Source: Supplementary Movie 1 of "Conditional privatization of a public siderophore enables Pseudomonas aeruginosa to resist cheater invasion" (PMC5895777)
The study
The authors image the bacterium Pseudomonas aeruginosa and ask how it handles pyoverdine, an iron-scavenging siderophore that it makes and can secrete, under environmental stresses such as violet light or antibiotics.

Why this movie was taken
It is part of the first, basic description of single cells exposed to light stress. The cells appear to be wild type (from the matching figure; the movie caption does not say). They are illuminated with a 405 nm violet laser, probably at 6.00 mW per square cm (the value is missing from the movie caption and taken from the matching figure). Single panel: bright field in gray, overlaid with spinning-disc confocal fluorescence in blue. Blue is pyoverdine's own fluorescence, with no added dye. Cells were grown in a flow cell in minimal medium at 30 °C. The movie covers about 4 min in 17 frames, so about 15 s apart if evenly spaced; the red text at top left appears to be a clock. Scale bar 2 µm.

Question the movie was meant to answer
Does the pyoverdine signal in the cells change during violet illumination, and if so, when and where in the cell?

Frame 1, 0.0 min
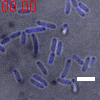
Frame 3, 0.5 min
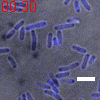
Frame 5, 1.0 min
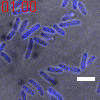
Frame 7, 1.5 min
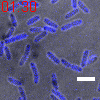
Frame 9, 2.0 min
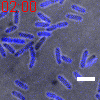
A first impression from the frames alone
The rise is fast, near-steady and starts with little change in the first 15 s. Seen: signal changes little from 0:00 to 0:15, then rises in most cells at a fairly steady pace until display saturation hides it, under the same light that could bleach it. Established: new synthesis by large peptide synthetases should be too slow for the earliest rise, and iron quenches pyoverdine. Inference: besides blocked secretion, light or reactive oxygen could act on molecules already present, by oxidising the non-fluorescent precursor to the chromophore or by photoreducing bound iron and unquenching the siderophore. A steady rise fits supply at constant rate or constant photon dose. These routes predict different behaviour when light is interrupted, which the retention reading alone does not address.

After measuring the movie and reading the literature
Glow rises faster than blocked export allows
Under strong violet light, bacteria brighten within tens of seconds and keep brightening for minutes, at least ten times faster than blocked export of their siderophore would allow on the source paper's own rates, so something else probably adds signal, but what it is was not tested.

Under violet light, flat-lying P. aeruginosa cells brighten in the pyoverdine channel within tens of seconds. In Movie 1 the mean signal rises almost linearly for two minutes (29 to 85 display units, R2 0.97), with 17 of 19 objects above twice the starting mean at 2 min. Clipping hides the later pace. The quiet first 15 s lies within error, and loose tracking disagrees. Movie 2 tests it better: the rise repeats, the first 10 s step is small (+2.9±1.3 against about 10), and the slope grows from 38 to 62 units/min. A slow start with mild acceleration describes it better than a delay and constant rate.

Non-producing cells stay dark at this light (Fig 1b), so this is not plain autofluorescence. The authors explain the rise by reduced export through PvdRT-OpmQ. Their pump mutant starts bright and stays flat (SFig 4). That counts for them and against a wider claim here, although it was done at half the light dose.

The first reader's doubt still has quantitative support. The paper's efflux assay gives a total loss of about 0.047 per minute (Fig 3c). If influx balanced loss beforehand, blocking all export adds under 5% of baseline per minute. All 12 tracked Movie 2 cells exceed this, by 36-fold or more over two minutes. The paper's lowest own estimate, about 2.2-fold in 2 min (Fig 1e), exceeds it more than tenfold. At 3 mW/cm2 the first 12 min do fit blocked export; by 20 min the gain is 2.5 times predicted. So retention alone looks insufficient in wild type at high light. This remains inference: figures were read by eye, steady state is assumed, and the assay followed imported pyoverdine, which newly made pyoverdine might outpace.

The cause is untested. Constant photon dose fits poorly: 12 mW min gives about 2.2-fold at 6 mW but 1.25-fold at 3 mW. Unquenching of mature iron-bound pyoverdine is disfavoured, because loaded non-producers do not brighten up to 3 mW (Fig 3b). Oxidation of the dark precursor remains open, since maturation is periplasmic and oxidative (PMC6206403). Against it stand the flat pump mutant and a ROS dye that does not rise at 6 mW (Fig 1e).

The rise and its speed are in the source (PMC5895777). What is left as new is the mismatch with its own efflux rate and the accelerating start. Dark-gap pulses, maturation mutants and the pump mutant at 6 mW would decide.

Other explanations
1. Blocked export alone (authors). For: pump mutant starts about 2.7x and stays flat at 3 mW; loss slows under light (Fig 3b,c); wild type at 3 mW for 0-12 min roughly fits (gain 0.99-1.7 times predicted). Against: from 16 min the gain is 2.2-2.5 times predicted and passes the pump mutant; at 6 mW the mismatch is over tenfold. 15%.
2. Fast-turnover pool of newly made pyoverdine invisible to an efflux assay that used imported pyoverdine. For: assay was in delta-pvdA cells; other exporters exist (PMC6206403). Against: pump mutant only 2.7x brighter. A form of retention. 15%.
3. Constant photon dose (one-photon chemistry). Against: at 12 mW min, about 2.2-fold (6 mW, 2 min, Fig 1e) versus about 1.25-fold (3 mW, 4 min, SFig 4); threshold in Fig 1d; Movie 2 accelerates. Different experiments, so not a strict test. 5%.
4. Photoreduction/unquenching of ferri-pyoverdine. Against: loaded non-producers only dim up to 3 mW (Fig 3b), and are almost flat in Fig 2b. Untested at 6. 10%.
5. Precursor maturation (preferred extra step). For: periplasmic, oxidative, needs producers. Against: flat pump mutant at 3 mW, and ROS dye did not rise at 6 mW in Fig 1e (only at 9), while Movie 2 blue rises before green. 30%.
6. Other yield change in producers (pH, membrane). No test. 12%.
7. New peptide synthesis. Too fast for seconds (established knowledge). 5%.
8. Autofluorescence, display or focus artefact. Against: null strain dark, stable background, second movie. 8%.

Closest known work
Nearest: PMC5895777 (source, opened). Same rise, null control, pump mutant; reads it as retention. Left as new: the flux-balance mismatch and the slow-start, accelerating early time course.
PMC6206403 (opened): review; precursor becomes fluorescent in the periplasm through PvdP and PvdO oxidations; PvdRT-OpmQ is not the only exporter. No light.
PMC10873284 (opened): polar pyoverdin accumulation in non-growing P. fluorescens over hours; cites the source for oxidative protection.
PMC3813593 (listing only): FRAP of pyoverdine-pathway proteins.
PMC9679993 (listing only): a photoreactive siderophore ligand in another molecule.

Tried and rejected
Otsu masks caught dust, replaced by a rod filter, which still catches some noise and the scale bar; the bar was removed for the counts in a check. Movie 1 tracking was too loose. Late plateau in Movie 1 rejected because of clipping. Movies 3-6 rejected for early kinetics. A strict 15 s delay and a strictly constant rate were rejected from Movie 2. Against my reading: flat pump mutant at 3 mW; wild type at 3 mW fits retention to 12 min; no ROS-dye rise at 6 mW in Fig 1e; Fig 1e fold much lower than the text; 2 of 19 Movie 1 objects barely risen at 2 min. Searches for light-driven pyoverdine brightening found no match, in an index of open papers only.

